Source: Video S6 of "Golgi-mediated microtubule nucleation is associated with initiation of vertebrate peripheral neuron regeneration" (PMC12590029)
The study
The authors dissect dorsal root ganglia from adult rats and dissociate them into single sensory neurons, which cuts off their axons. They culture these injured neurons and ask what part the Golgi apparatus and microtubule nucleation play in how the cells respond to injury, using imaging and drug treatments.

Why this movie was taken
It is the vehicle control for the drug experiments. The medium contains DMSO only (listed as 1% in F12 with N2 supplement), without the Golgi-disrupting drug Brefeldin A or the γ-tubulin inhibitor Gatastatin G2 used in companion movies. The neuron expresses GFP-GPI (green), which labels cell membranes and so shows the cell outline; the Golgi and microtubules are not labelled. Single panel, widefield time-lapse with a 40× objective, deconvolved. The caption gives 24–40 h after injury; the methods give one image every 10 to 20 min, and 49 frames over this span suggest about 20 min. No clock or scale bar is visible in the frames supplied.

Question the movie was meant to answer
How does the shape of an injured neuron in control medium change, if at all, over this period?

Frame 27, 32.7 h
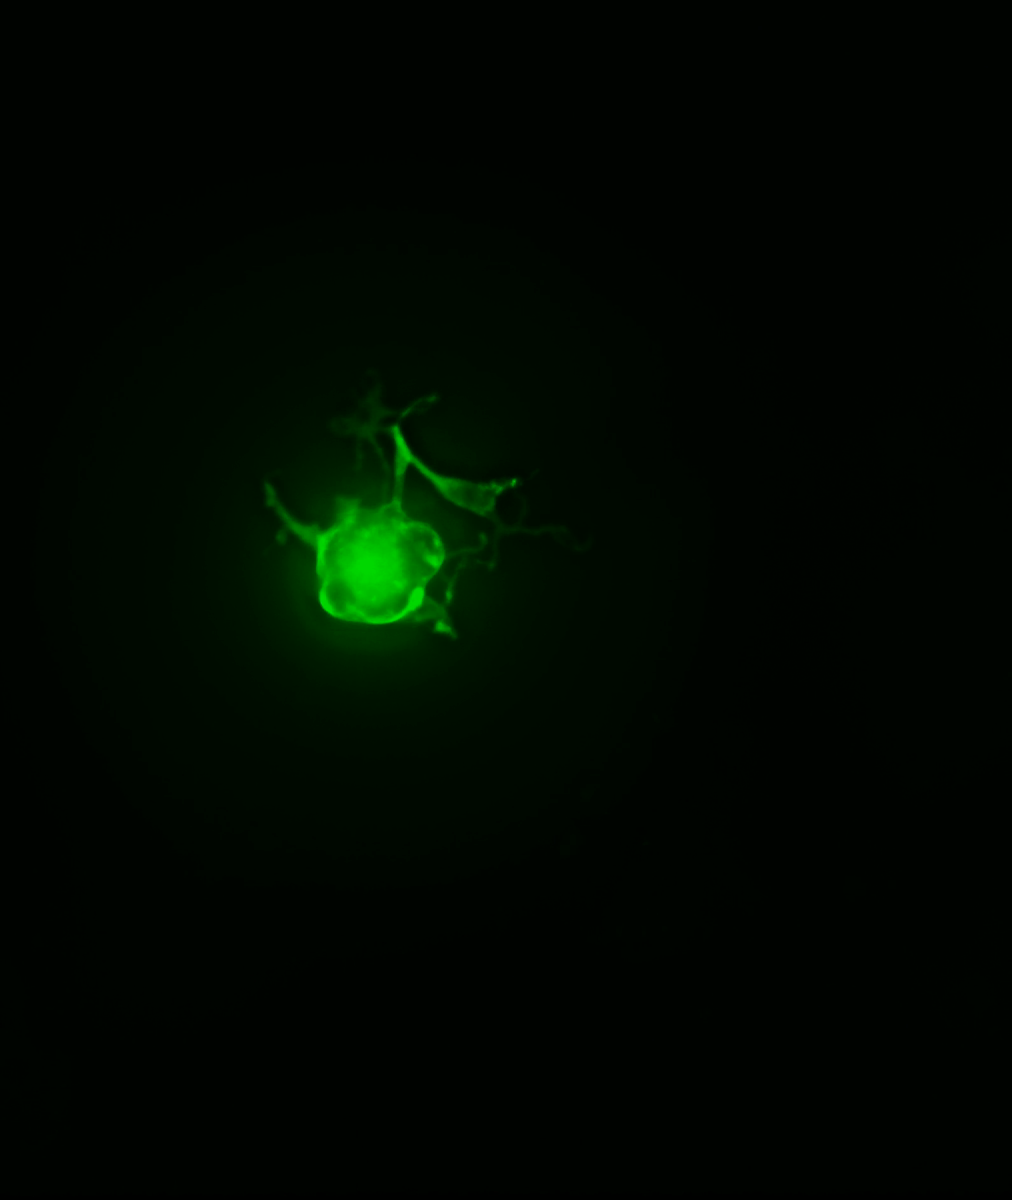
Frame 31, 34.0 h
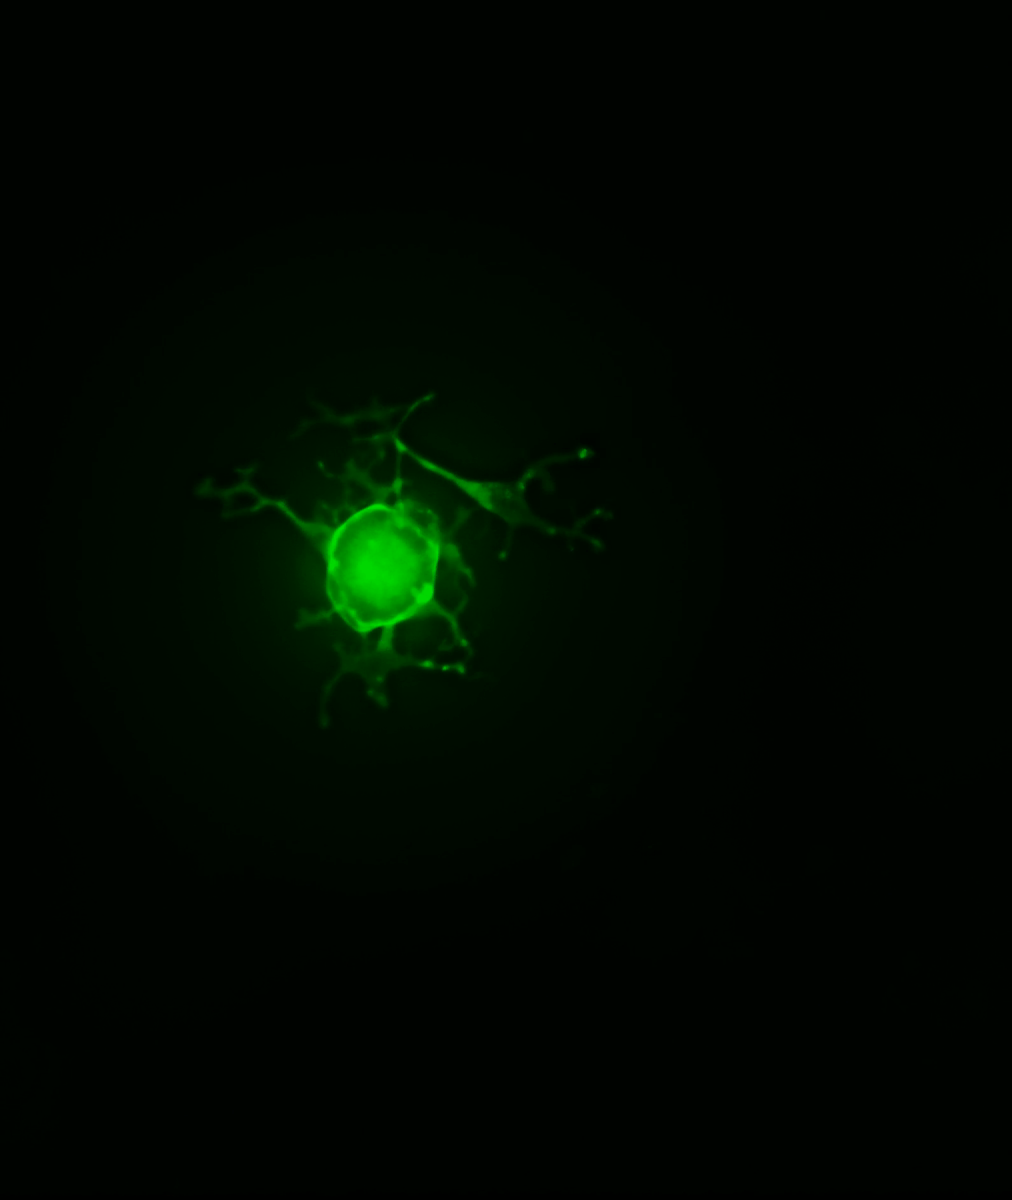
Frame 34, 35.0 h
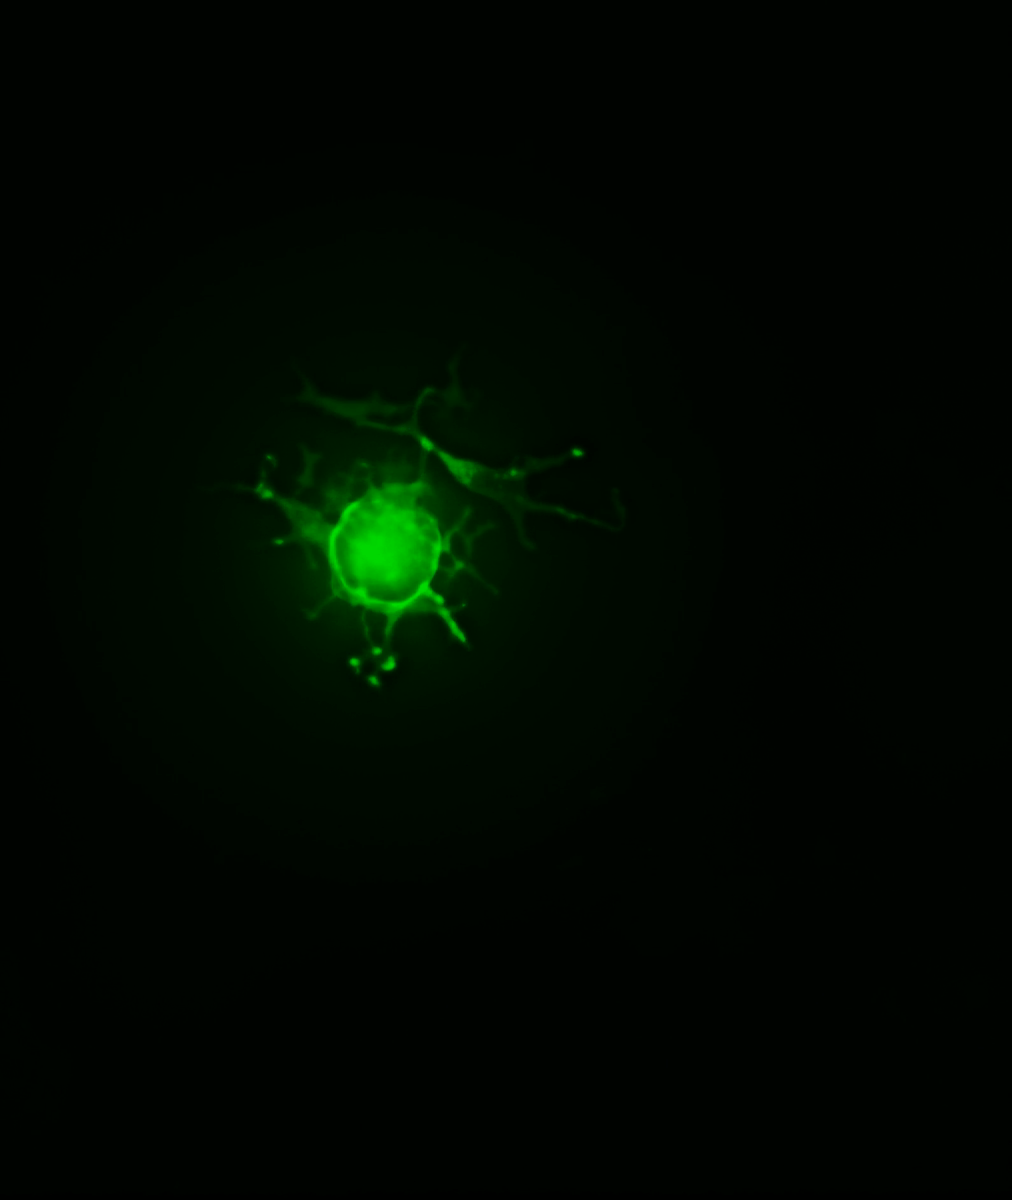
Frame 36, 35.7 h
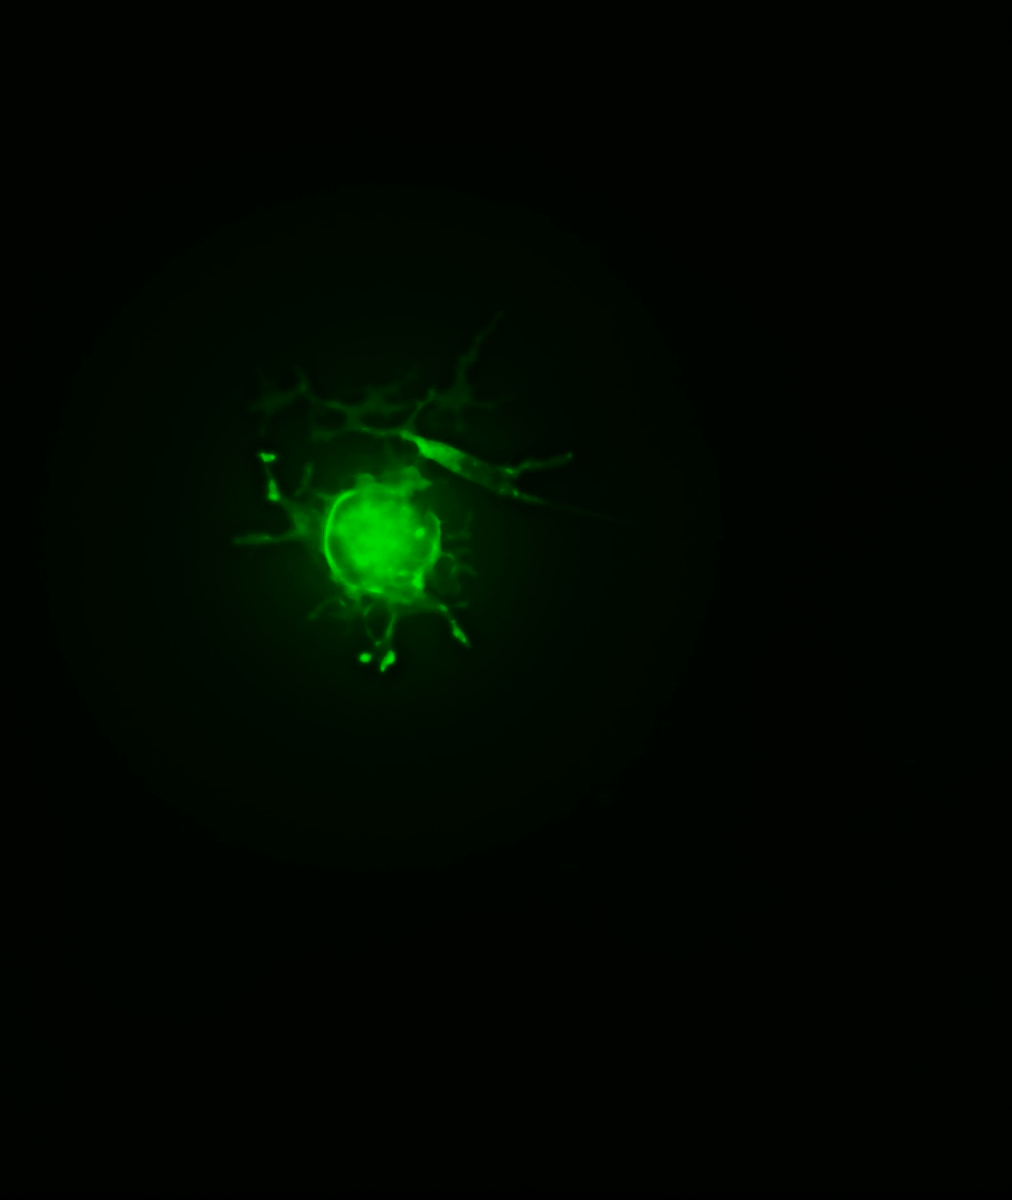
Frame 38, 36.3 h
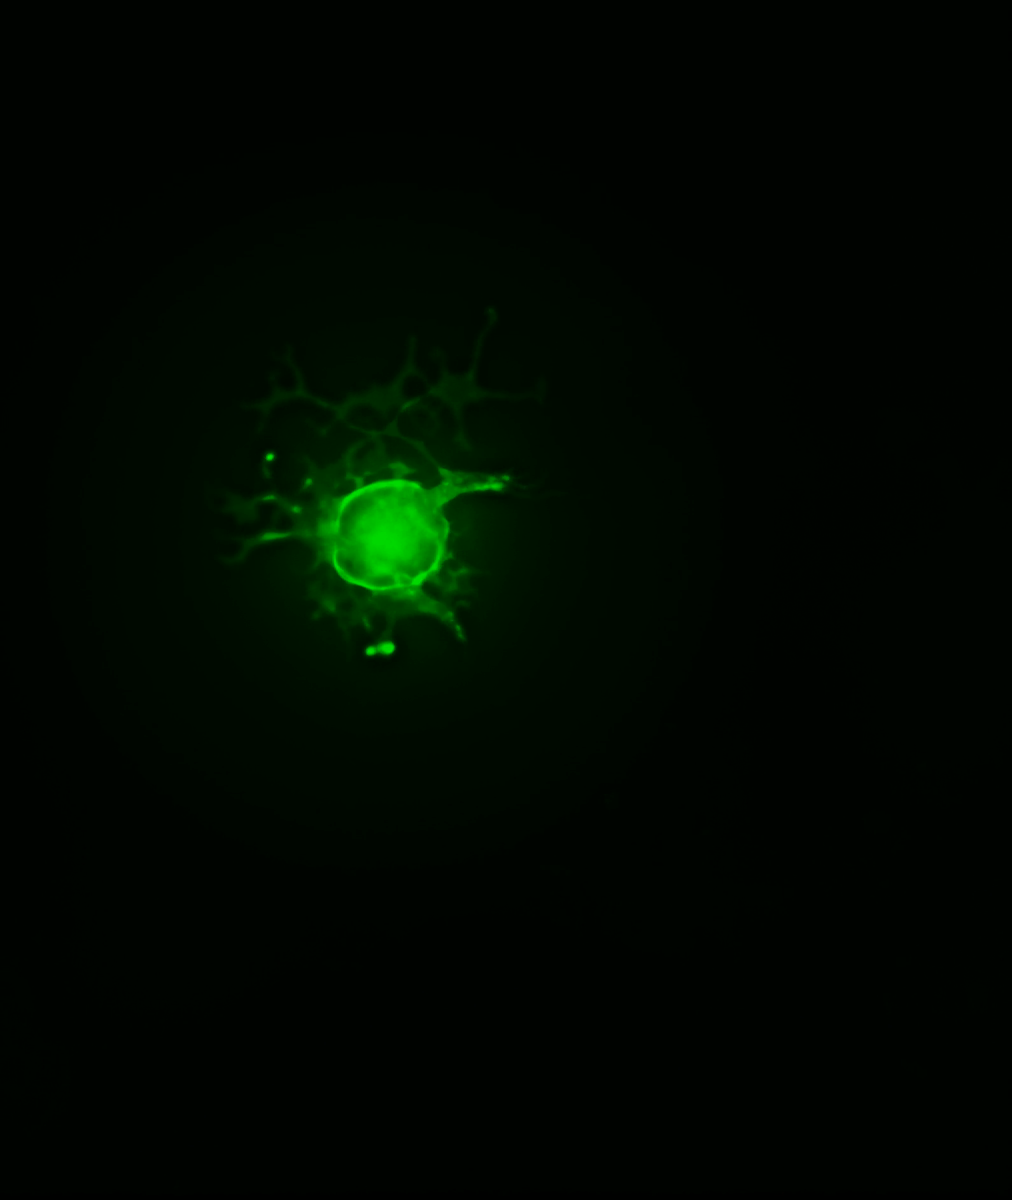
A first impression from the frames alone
The eventual leader grows from a short process that had persisted for hours, not from the fastest or largest early sprouts. Seen: a short bright foot is present in this sector by about 31.7 h. It changes shape but stays through 34-36.3 h, becomes a smooth stout shaft by 36.7-37 h, then carries the large growth cone at 37.7-38.3 h. The more dramatic trials (hook arm surges near 30 and 32 h, sheet at 33.3 h, opposite process at 34 h) are all withdrawn. Inference: persistence and local material at the base may predict the winner better than early length or sheet size. The foot may mark a site already primed with microtubules or adhesion. This is one cell, and identity is inferred across skipped frames.

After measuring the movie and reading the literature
Winning nerve sprout began as an old stub
In one injured sensory neuron the branch that finally raced ahead grew from a short stub that had been there for hours, but two rival stubs had lasted as long up to that point, and in the only other neuron that could be checked the leader grew where no stub was detected.

What cannot be said comes first. Whether an old stub predicts the winning axon needs many control cells, and only two leaders could be traced: one came from a lasting stub and one did not. No microtubule or adhesion marker is present, so any cause is untested.

An injured adult sensory neuron must put out a new axon from a cell body that has lost its old one. In this control movie the cell tries many short processes for half a day, then one runs away to the lower right. In this one cell the lineage is real. The winner traces back without a gap to a short foot that appears at frame 23 (31.3 h), as a side branch at the base of an older process visible from the first frame. The foot shrinks at frames 27-28 and thins at 36-38, but its base stays above background in 23 of 23 frames. Its tip is pinned within about 4 by 10 pixels over frames 32-39 while the cell body moves 29 pixels. It was shorter than the longest competitor in 16 of 16 frames before the switch.

Persistence does not explain the choice. Up to frame 38 two other processes, upper left and upper right, had lasted as long as the leader's own ancestor. They were not 'all withdrawn': the upper-left one shortened, then regrew threefold at frame 30. In Video S1 the leader bursts out at frames 41-44 from a sector at background for the previous 40 frames, of which 30 are independent. A synthetic foot added there was recovered at contrast 20 but not reliably at 10, so a moderate foot would have been seen and a very faint one missed.

Some measurements favour the first reader. The leader's track is the only one of the three that never drops toward background; both rivals do so at frames 39-46, though at or after the switch and amid crowding. The foot had the brightest base in 11 of 16 frames, but ranked second or third just before take-off. Frames look intensity-matched, so brightness cannot be followed through time.

The source paper shows this cell at three times in Figure 4E and uses it as a control that regenerates, without tracing sprouts. The nearest study opened describes developing brain neurons whose neurites oscillate until one escapes into sustained growth; another shows an early short neurite losing to a later, longer one. What is new is a single traced example in an adult sensory neuron. Tracking sprouts in the paper's 31 time-lapse control cells would be the proper test.

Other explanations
1. Site primed by stable microtubules. For: stout shaft at f39-40 just before elongation. Against: nothing direct; the paper's EB3 movies at 36 h show comets leaving the Golgi 'with no apparent polarization'. Untested; about 15%.

2. Site primed by adhesion. For: tip pinned within 4 x 10 px while the soma moves 29 px, and new growth leaves from that point. Against: the south beads also stay for hours without leading, though they shift more (SD 12.5 px in y). Untested as a cause; about 30% as a contributor.

3. Base brightness predicts the winner. For: rank 1 in 11 of 16 frames f23-f38. Against: rank 4 at f31 and 2-3 at f36-f39, just before the switch; focus or height could produce it. About 15%.

4. Foot lost and a new process formed at the same place. Against: contrast at least 60 in 23 of 23 frames and a continuous tip. About 10%, mainly at f28-29 or f38-39.

5. Chance. With three processes present from the start, a leader arising at one of them is unremarkable. Cannot be excluded.

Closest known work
Nearest opened: PMC13538037 (Nature 2026; passages). Cultured developing brain neurons: neurites oscillate, then one escapes to persistent growth; 'persistent growth, rather than growth speed' drives axon formation. Same: many trials, one late sustained winner that need not be the fastest. Differs: cell type; persistence there is sustained extension, not the age of a static stub.

PMC12385866 (Gels 2025; passages): with order and length separated (11 neurite pairs), an early short neurite lost to a later longer one. Same: being first does not fix the winner. Differs: length decides there; here the leader was not the longest before the switch.

PMC12590029 (source; opened): same cell, outcome counts only.

Abstracts only: PMC9635826, PMC9635824 and PMC4805541 (microtubule flow or actin waves before axon choice); PMC11850000 (DRG axon asymmetry in vitro).

Left as new: one traced lineage in an adult sensory neuron, with a pinned tip before take-off.

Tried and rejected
Brightness over time as evidence of material build-up: rejected, frames look intensity-matched. Stage drift as sole cause of a fixed tip: rejected, the soma moves while the tip does not. Extents of 230-270 px in f1-f11 are faint background debris and were ignored. WNW and NE tracks after f38 are not used as identities, since they fall to background among many sprouts. The first kymograph script gave no output and was rewritten. My earlier count of 12 of 16 brightest frames was wrong; it is 11 of 16. Testing in mmc8 and mmc10: not possible, processes predate a baseline.

